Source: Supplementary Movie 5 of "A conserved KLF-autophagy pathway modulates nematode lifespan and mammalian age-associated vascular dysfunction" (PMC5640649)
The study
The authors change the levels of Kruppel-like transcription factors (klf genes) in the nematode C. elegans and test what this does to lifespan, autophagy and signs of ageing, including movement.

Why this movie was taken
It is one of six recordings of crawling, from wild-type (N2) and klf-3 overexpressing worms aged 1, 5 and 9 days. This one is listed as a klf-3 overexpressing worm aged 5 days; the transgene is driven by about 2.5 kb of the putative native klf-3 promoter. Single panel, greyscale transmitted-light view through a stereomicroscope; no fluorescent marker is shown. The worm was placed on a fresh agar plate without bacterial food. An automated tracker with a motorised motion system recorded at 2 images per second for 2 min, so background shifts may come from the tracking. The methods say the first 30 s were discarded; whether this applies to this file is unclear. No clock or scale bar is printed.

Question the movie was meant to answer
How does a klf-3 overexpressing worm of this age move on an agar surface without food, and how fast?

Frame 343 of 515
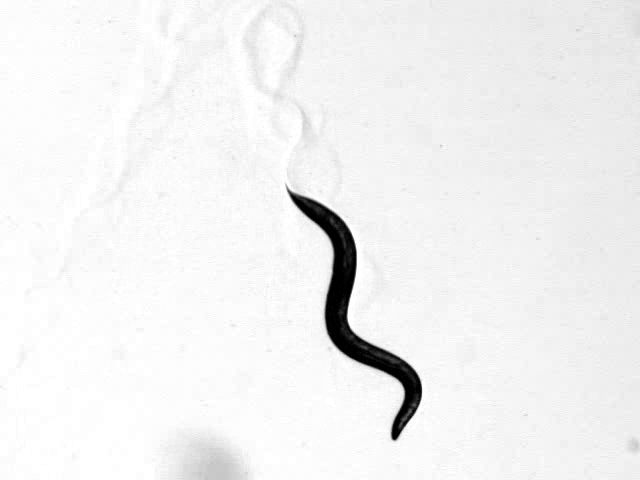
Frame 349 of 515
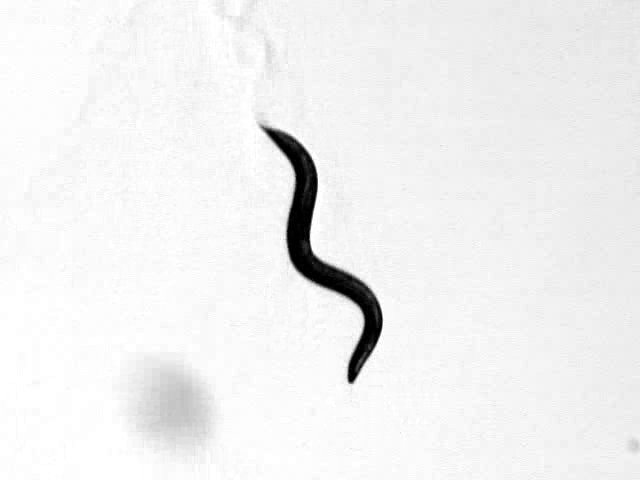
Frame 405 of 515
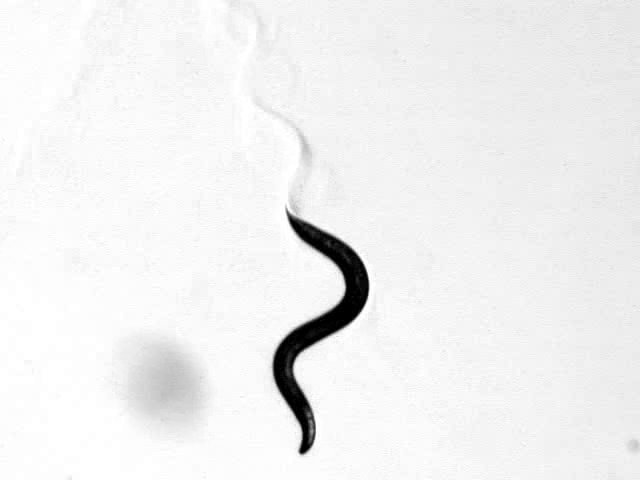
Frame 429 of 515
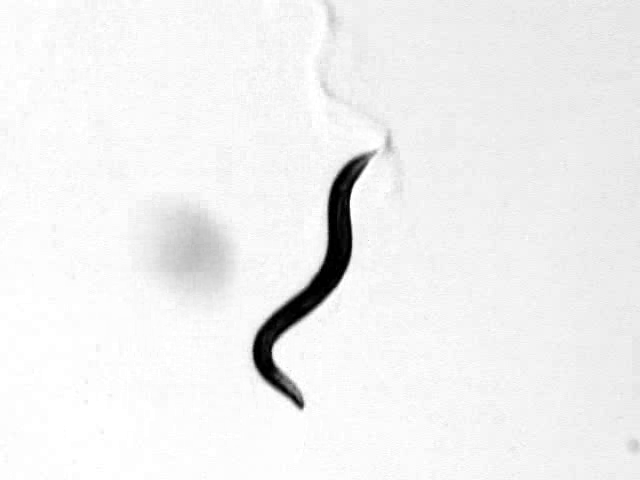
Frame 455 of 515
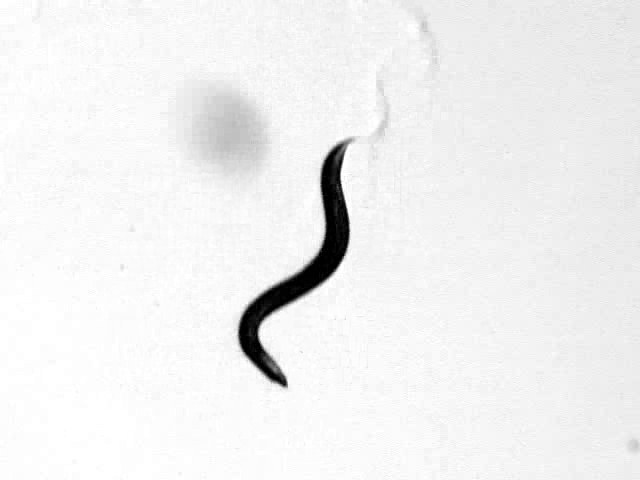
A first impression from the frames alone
The worm changes heading by roughly 40 degrees through a pause and one deep head hook, without a reversal or an omega turn. Seen: before the pause (324-349) the tail-to-head line points to one side of the plate's long axis. After the restart (429-509) it points to the other side by a similar amount, roughly 40 degrees in total by eye, and it stays there for several cycles. The turn follows the side of the single deep head hook at about 382, which is passed into the trunk by 397-412. My notes described the stop and the restart but missed the lasting course change. Known: gradual steering and reversal-omega turns are the standard reorientation strategies, and shallow turns without a reversal also occur. Inference: the stop may be a decision point, where the head samples sideways while the trunk waits and the chosen bend then sets the new course. If so, the pause is a steering manoeuvre and not a lapse in drive. This is a single event.

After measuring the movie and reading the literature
Worm veers after a brief stop
In one recording, a crawling worm halted as the microscope stage moved, swept its head from side to side, and then veered by about 50 degrees over the next few body waves; whether the stop had anything to do with the turn could not be tested.

First, what could not be tested: the claim that the pause is a steering manoeuvre needs many pauses and matched pause-free runs. Here there is one forward-pause-forward event in one worm, with no repeat in the five other movies (four scoreable, in part).

The course change itself is seen. After joining stage positions by background correlation, with static controls at zero, the path ran steadily at about -67 to -70 degrees before the stop, -86 to -90 across the restart, -102 in the first full cycle after it, and on to -122 by frame 505. The body axis, which needs no registration, agrees. The total is 50-55 degrees, of which roughly 20-35 belongs to the restart and first cycle; the worm then keeps curving.

The stop is misdated. The worm ran normally until 344 and was halted during a stage move at 344-350. With the trunk held, the head made a 139-degree hook, an opposite sweep at 373, and a second same-side hook of 179 degrees at 385. Between hooks the tail slipped back 11 pixels, 3.6% of body length. The second hook entered the trunk at about 130 degrees, against medians of 54-119 for other forward bends, though one bend before the earlier reversal reached 126. That an over-deep bend rotated the path is plausible but inferred.

Evidence on whether the pause matters is mixed. Against a special role: the first hook was on the same side and was not followed; curving continued long after the stop; and the N2 day 1 worm changed heading by up to 48 degrees over equal spans without stopping. In favour: this worm's own earlier run was nearly straight (59-65 degrees over frames 1-169), and the klf-3 day 1 worm never exceeded 38 degrees. The only other trunk stop found, in klf-3 day 9, led into a reversal.

The stage may have evoked the stop. Both clear forward stops in this movie began within stage moves, but 11 of 13 assessable moves were followed by none, and no chance test was run. This remains a rival for the stop only.

The paper's figure for this experiment, Fig. 2g, plots mean speed alone; the locomotion passages and the searched supplement do not treat turns or pauses. The nearest paper opened describes shallow turns as sudden changes in the bending wave; reversal-free curves and a locomotion-stop neuron are also published. What is left is one particular sequence in one animal: a new case of a known kind, of low interest.

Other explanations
1. Stop evoked by stage movement (cause of the stop, not of the turn), about 35%. For: 2 of 2 clear stops of forward crawling in the main movie (reversal onset at 169-175, pause at 344-350) began within stage moves; klf-3 day 1 goes into reverse at the move at 322. Against: 11 of 13 assessable moves during forward crawling in the main movie were followed by no stop; the klf-3 day 9 stop has no stage move; moves are set by worm position, so timing is not independent; no chance test was run. In klf-3 day 1 a switch out of reverse also falls at 359, but apparent switches after 436 are unreliable because head-tail assignment flips there.
2. Pause as steering decision with head sampling, about 20%. For: both-sided head sweeps with trunk held; last hook's side matches the turn; turn larger than this worm's own pause-free run at 1-169. Against: first hook on the same side not followed; 1 event; 0 repeats; curving continued afterwards.
3. Abortive reversal, about 25%, compatible with 1. For: 11-px backslip. Against: tiny, and timed with unbending of the head.
4. Registration or stage artefact, under 3%. Against: pause and restart lie in one static interval; body axis agrees with path.
5. klf-3 or age effect: not testable, one worm per condition.

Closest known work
Nearest opened: PMC3391229. Crawling trails are piecewise-harmonic curvature with sudden changes of amplitude, wavevector or phase, giving shallow and sharp turns; it cites Kim et al. 2011, 'The shallow turn of a worm' (not opened). Same: an altered bend wave changes course without a reversal. Differs: passages read do not tie it to a stop. Left as new: only the sequence stop, rejected hook, backslip, repeated hook, veer, in one worm.
PMC4653917 (opened): gradual curves while moving forward in acid avoidance. Differs: sensory gradient, no stop.
PMC6736843 (opened): RIS locomotion-stop neuron; states that animals slow or halt to integrate input or change direction; posture held in the stop; cites a four-state model with brief pauses between forward and reverse. Differs: stops mostly precede reversals; no pause-then-veer test in passages read.
Abstract only: PMC3604732 (irregular head movement increases with age); PMC5030097 (head-curvature pulse in coiled turns).

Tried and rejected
Centroid-speed pause detector: failed its positive control, missing the main pause because head sweeps move the centroid; replaced by a trunk-node detector that finds it, in two pieces, 351-360 and 367-377. Trunk image correlation dropped as a slip measure because the body slides along its own shape; tail tip used instead. Axis velocity in other movies suffers head-tail flips; only long forward runs were scored for heading. Move 82-87 locked on zero shift; not used. A check failed on a library argument. Not run: chance test of stage-move coincidence. Real frame rate unknown (515 frames do not match 2 Hz for 2 min), so no seconds are given.

